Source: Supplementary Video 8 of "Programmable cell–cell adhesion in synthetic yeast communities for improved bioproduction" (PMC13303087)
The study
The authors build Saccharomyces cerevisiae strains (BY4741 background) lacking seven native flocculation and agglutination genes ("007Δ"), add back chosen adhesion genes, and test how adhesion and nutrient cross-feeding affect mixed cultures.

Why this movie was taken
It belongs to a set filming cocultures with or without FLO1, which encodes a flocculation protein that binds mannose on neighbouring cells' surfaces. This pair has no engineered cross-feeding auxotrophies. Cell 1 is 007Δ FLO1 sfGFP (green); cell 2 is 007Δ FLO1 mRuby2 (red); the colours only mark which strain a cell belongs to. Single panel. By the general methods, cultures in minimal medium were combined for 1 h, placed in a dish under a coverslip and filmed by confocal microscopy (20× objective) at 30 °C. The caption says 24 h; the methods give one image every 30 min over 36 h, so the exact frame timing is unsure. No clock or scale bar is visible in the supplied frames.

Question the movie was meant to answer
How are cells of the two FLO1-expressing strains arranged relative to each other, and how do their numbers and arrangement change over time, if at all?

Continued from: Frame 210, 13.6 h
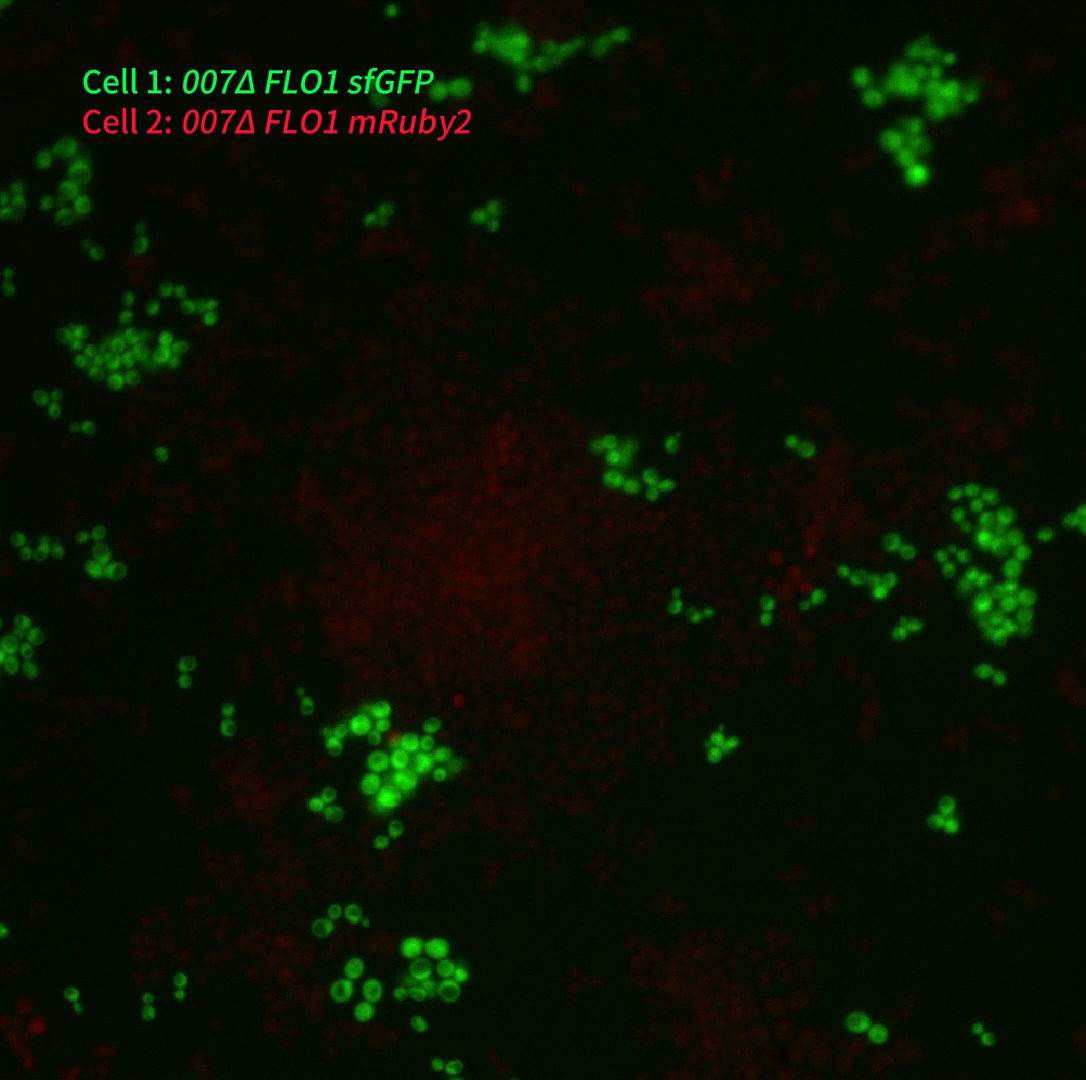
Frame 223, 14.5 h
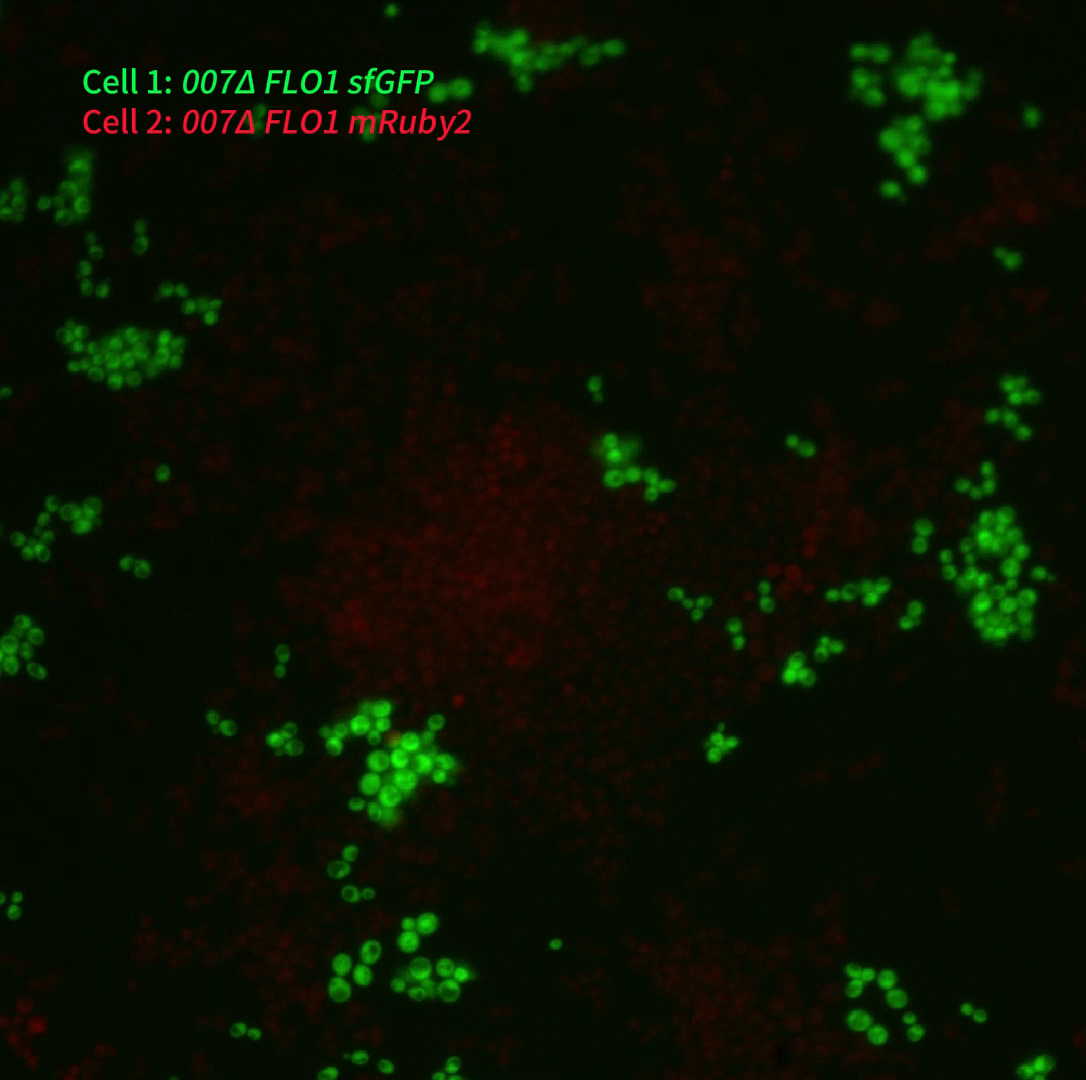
Relocation of small sfGFP groups now changes the arrangement more than division does, in one step between 13.9 and 14.1 h. Around a pair of large cells near the lower edge, which itself arrived only in the last interval, about seven more cells appear as a loose arc, far too many for that pair's own budding. They probably drifted or settled there, since yeast cannot swim. A small isolated group to its upper right vanishes while a similar one appears about ten cell diameters away at the mRuby2 carpet's flank, possibly the same cells.

Dense families mostly hold their ground, perhaps because many wall contacts and greater mass resist flow. The large family right of the carpet loses its open upper fringe and becomes more compact as small groups appear above it, suggesting that weakly joined cells detach. Several sfGFP groups touching the carpet also stay put, consistent with cross-strain Flo1 binding, but others there shift. The long-lagging doublet beside mRuby2 neighbours is still two cells and the enclosed mRuby2 cell remains single. sfGFP still does not penetrate the carpet's core.

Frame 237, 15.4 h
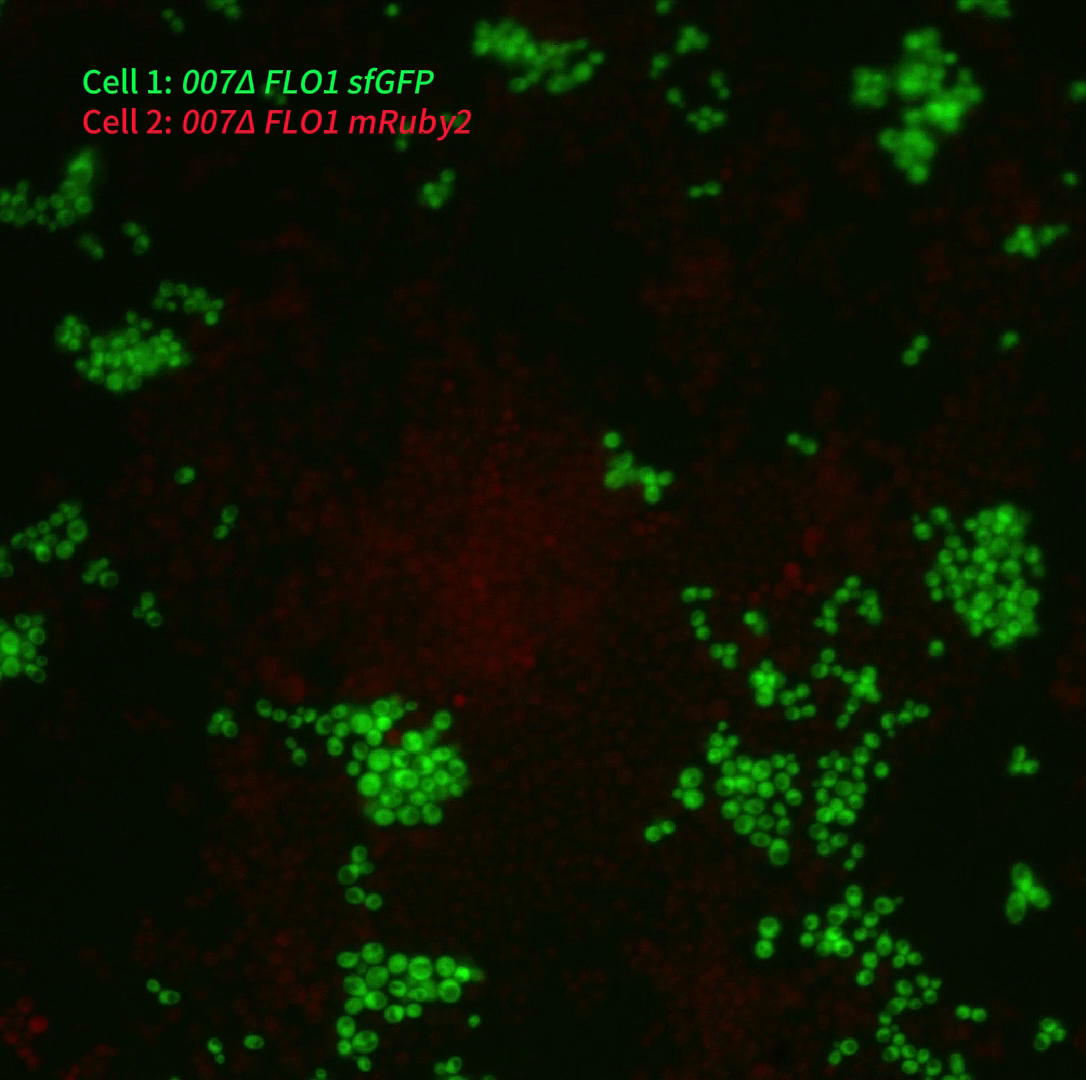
Arrival and capture now build sfGFP groups faster than division can, while mRuby2 cells advance over the same ground. In three steps, open ground at the mRuby2 carpet's lower right margin gains scattered pairs, then small clusters, and finally two rafts totalling roughly 40 cells. The area covered by sfGFP in this region grows nearly fourfold in these three steps, about 1.2 h on this clock, against about a fifth elsewhere. Earlier doubling took nearly 3 h, so most newcomers probably drifted in from outside the view or settled from above. sfGFP counts here therefore no longer measure division.

One small resident group keeps its place while newcomers collect beside it. Flo1 may be catching cells as their walls touch, though settling or crowding could also gather them. Looser groups nearby still move or vanish.

The mRuby2 carpet meanwhile spreads from about a fifth to about two-fifths of the ground left free of sfGFP here, so its cells now surround much of both rafts, though not their interiors. Established sfGFP families condense too: the one right of the carpet closes its internal gaps, and separate groups below the floc join into one block, probably through growth plus captured cells. The enclosed mRuby2 cell remains single.

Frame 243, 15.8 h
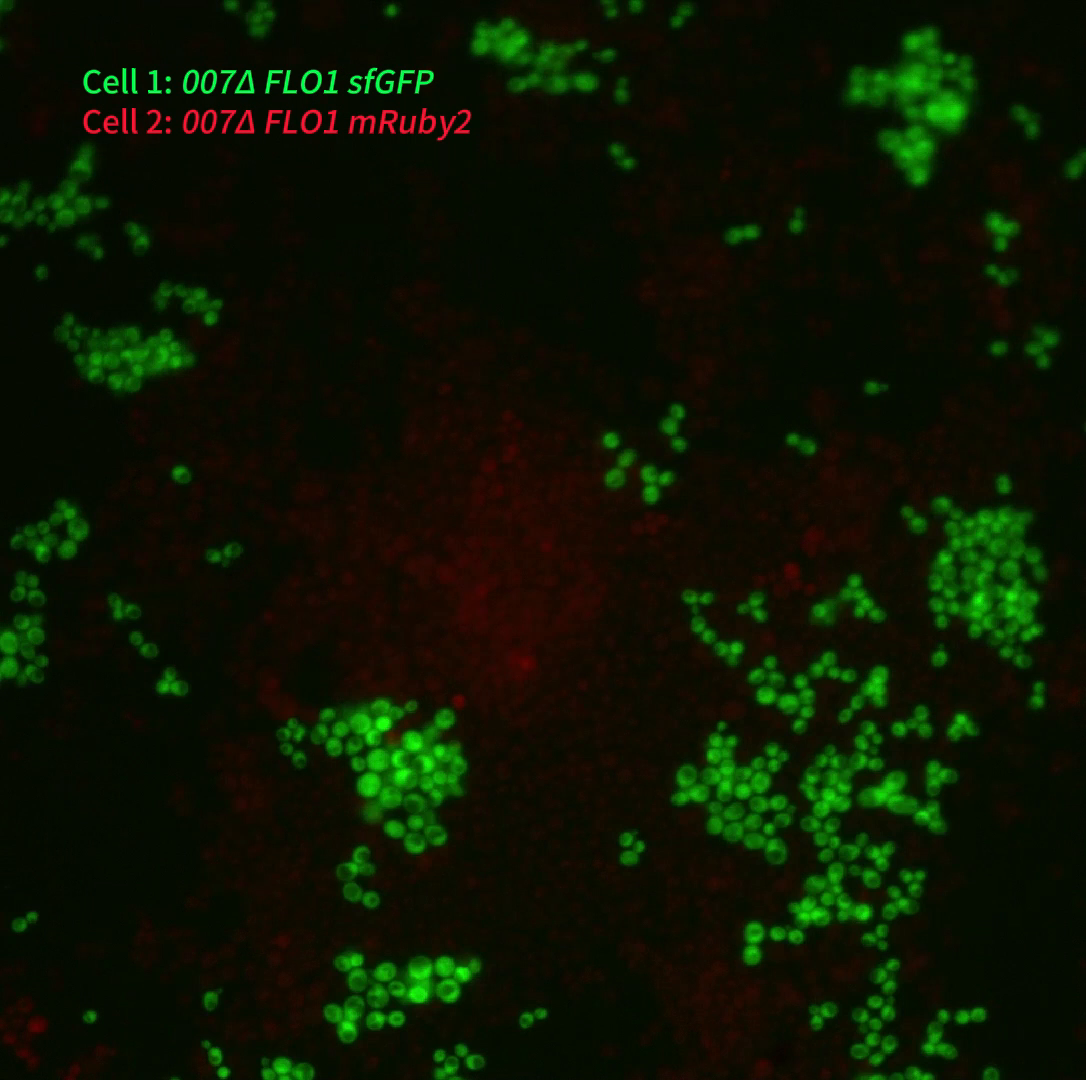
Drifting sfGFP groups are now linking into a loose network at the mRuby2 carpet's lower right margin. In a single step after 15.7 h, the left raft takes in small groups at its edge, while the right raft gains clusters on its outer side and extends down almost to the cluster below. A chain of small cells now reaches toward a nearby large-celled doublet. At the same time, two isolated groups on the open ground disappear, one of them four large cells. They may be among the newcomers, though the jump is too large to prove it. Flo1 probably helps hold touching groups, since the left raft keeps its place, but crowding could do the same.

Capture remains reversible: a tight group above the rafts opens into separate cells, and the chain toward the lower edge breaks up. Around the enclosed mRuby2 cell, the sfGFP family loses its trailing chain but gains cells below.

The mRuby2 carpet keeps advancing and now fills about half the ground between and around the sfGFP groups here. Its core still lacks sfGFP cells, so the joining is mainly between same-strain groups, set within a spreading mRuby2 layer.

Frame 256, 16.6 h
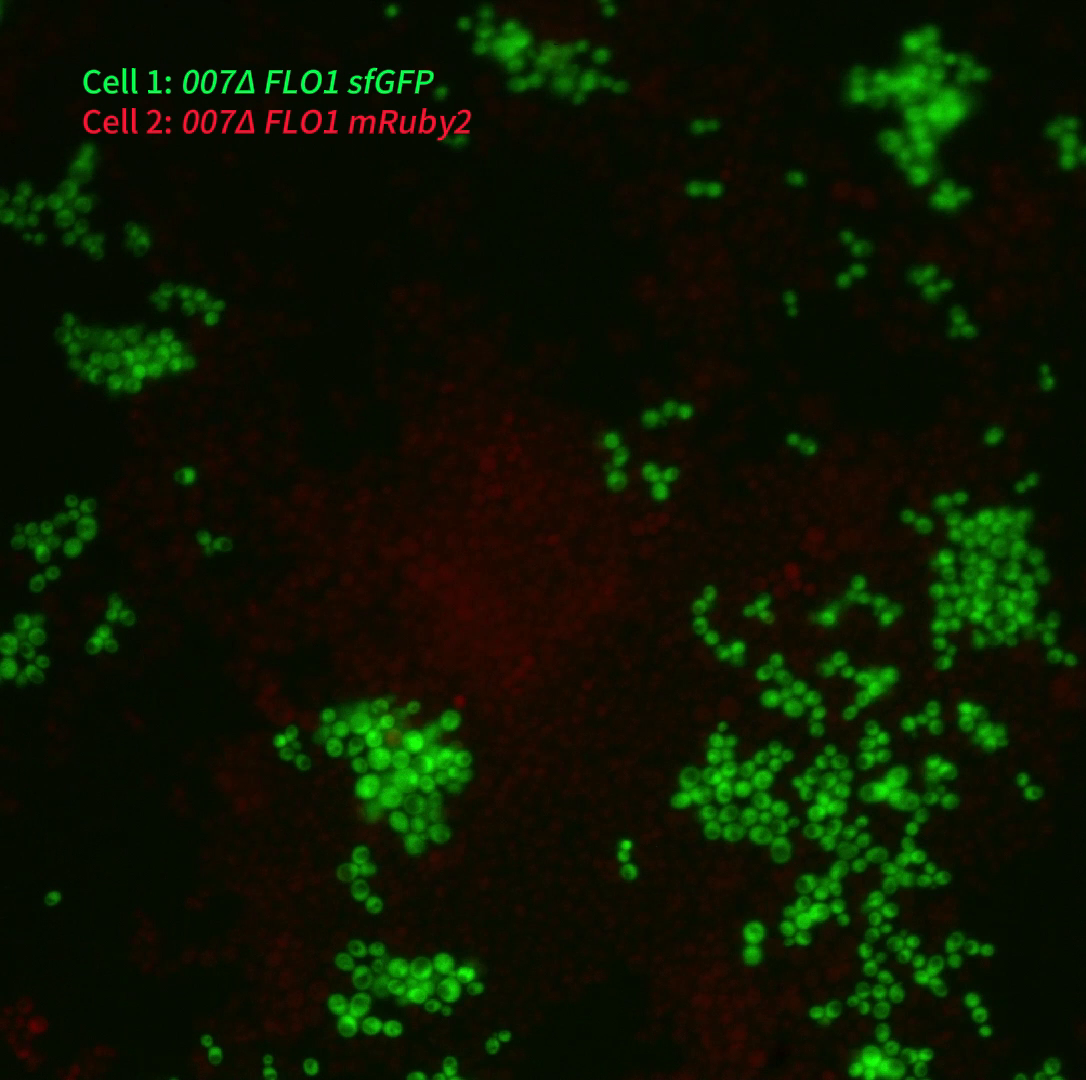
The sfGFP network is consolidating in its middle while still trading cells at its edges, all in one step between 16.2 and 16.4 h. The right raft and the cluster below it now join through a nearly continuous string of small cells. The left raft also closes up and narrows its gap to them. Budding probably fills some gaps, with drifting groups filling others. Flo1 would help hold each new contact, but these frames do not test it.

Weak links still fail: the small-cell chain that had reached the large-celled doublet is gone, though the doublet itself stays, and small groups on open ground vanish or reappear elsewhere. Some may be caught nearby, since the family right of the carpet gains trailing cells along its lower edge and the large family far above acquires a cluster beneath it.

The mRuby2 carpet grows around the network and covers more than three-fifths of the ground left between its lobes and about it, so the sfGFP arms now run through an mRuby2 layer. In its core the carpet loses a bright spot and looks more even, perhaps through shifting or defocus. sfGFP still does not penetrate that core, and the enclosed mRuby2 cell remains single.

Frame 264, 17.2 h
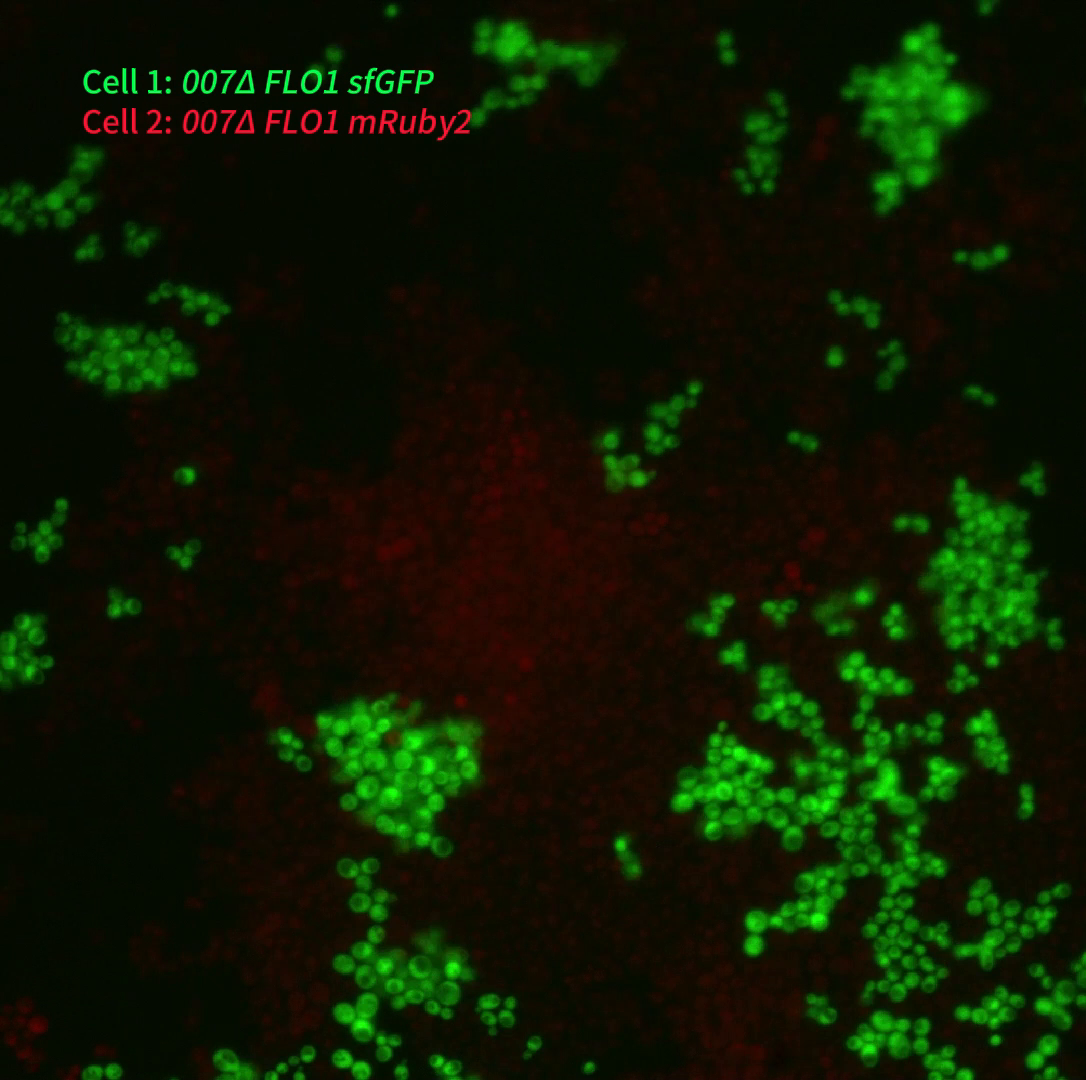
The sfGFP network at the mRuby2 carpet's lower right margin is now becoming one connected sheet. In the first of two steps, just after 16.7 h, cells fill the gap between the left and right rafts, a chain links the persistent large-celled doublet to its neighbouring cluster, and a branched arm extends on the outer side. These gains come in one step, too fast for budding alone, so drifting cells probably supply much of the material and Flo1 may hold what lands. By 17.2 h the rafts are denser and partly hazy, perhaps because cells are stacking, although a focus shift could look similar.

Below the floc, the short chain reaches the lower family. Elsewhere groups still break up: two small families at the far left lose cells, and a cluster of about fifteen appears on open ground at the top.

The mRuby2 carpet closes in just as fast, from about three-fifths to nearly nine-tenths of the ground the network leaves free. Dim mRuby2 cells now lie on every side of the sheet and in its larger gaps, so contact between strains lengthens greatly along its margins. Yet sfGFP stays out of the carpet's core, and joining remains mostly same-strain.

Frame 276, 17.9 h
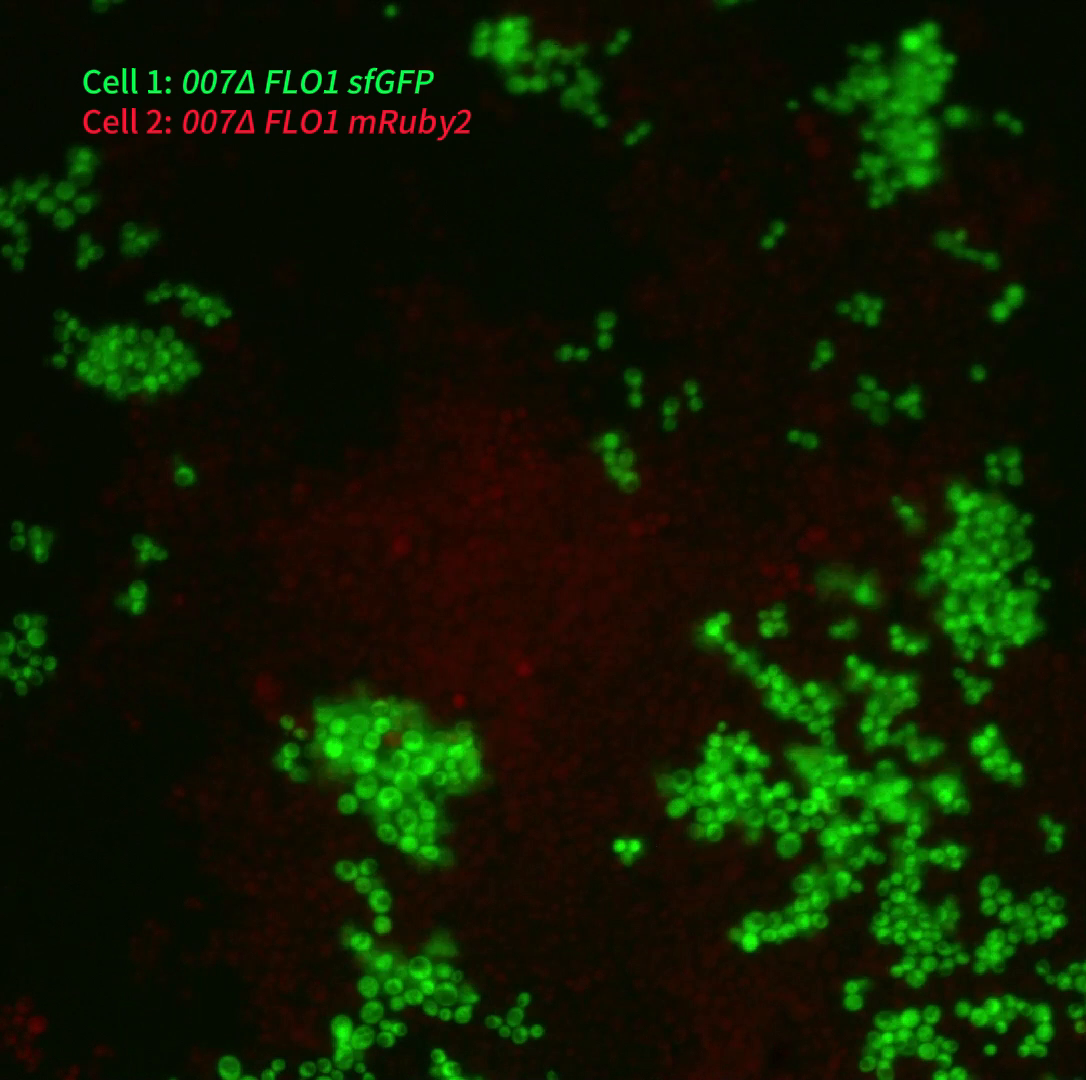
The sfGFP network is thickening into compact, branched lobes, while weakly joined groups elsewhere break apart. Small clusters above the network line up by 17.5 h and by 17.9 h form a continuous, cell-dense arm. The arm holding the large-celled doublet also condenses. Budding and newly landed cells probably both contribute, with Flo1 stabilising wall contacts, though crowding could look similar. The middle turns hazier, consistent with stacking, although focus may contribute. Gaps still separate several lobes, so my "one connected sheet" was too strong. These gaps are not empty: mRuby2 cells now cover almost all of the ground around and between the lobes, so sfGFP has little open ground left to spread into here.

At the mRuby2 carpet's upper edge, a small chain is replaced by scattered pairs, with more pairs above it, probably mothers and daughters that stay joined as the chain separates. The cluster of about fifteen vanishes by 17.5 h, and the large family beyond it narrows on one flank.

The family around the enclosed mRuby2 cell closes tighter, yet that cell stays single. No sfGFP groups enter the carpet's core, so contact remains mainly at borders.

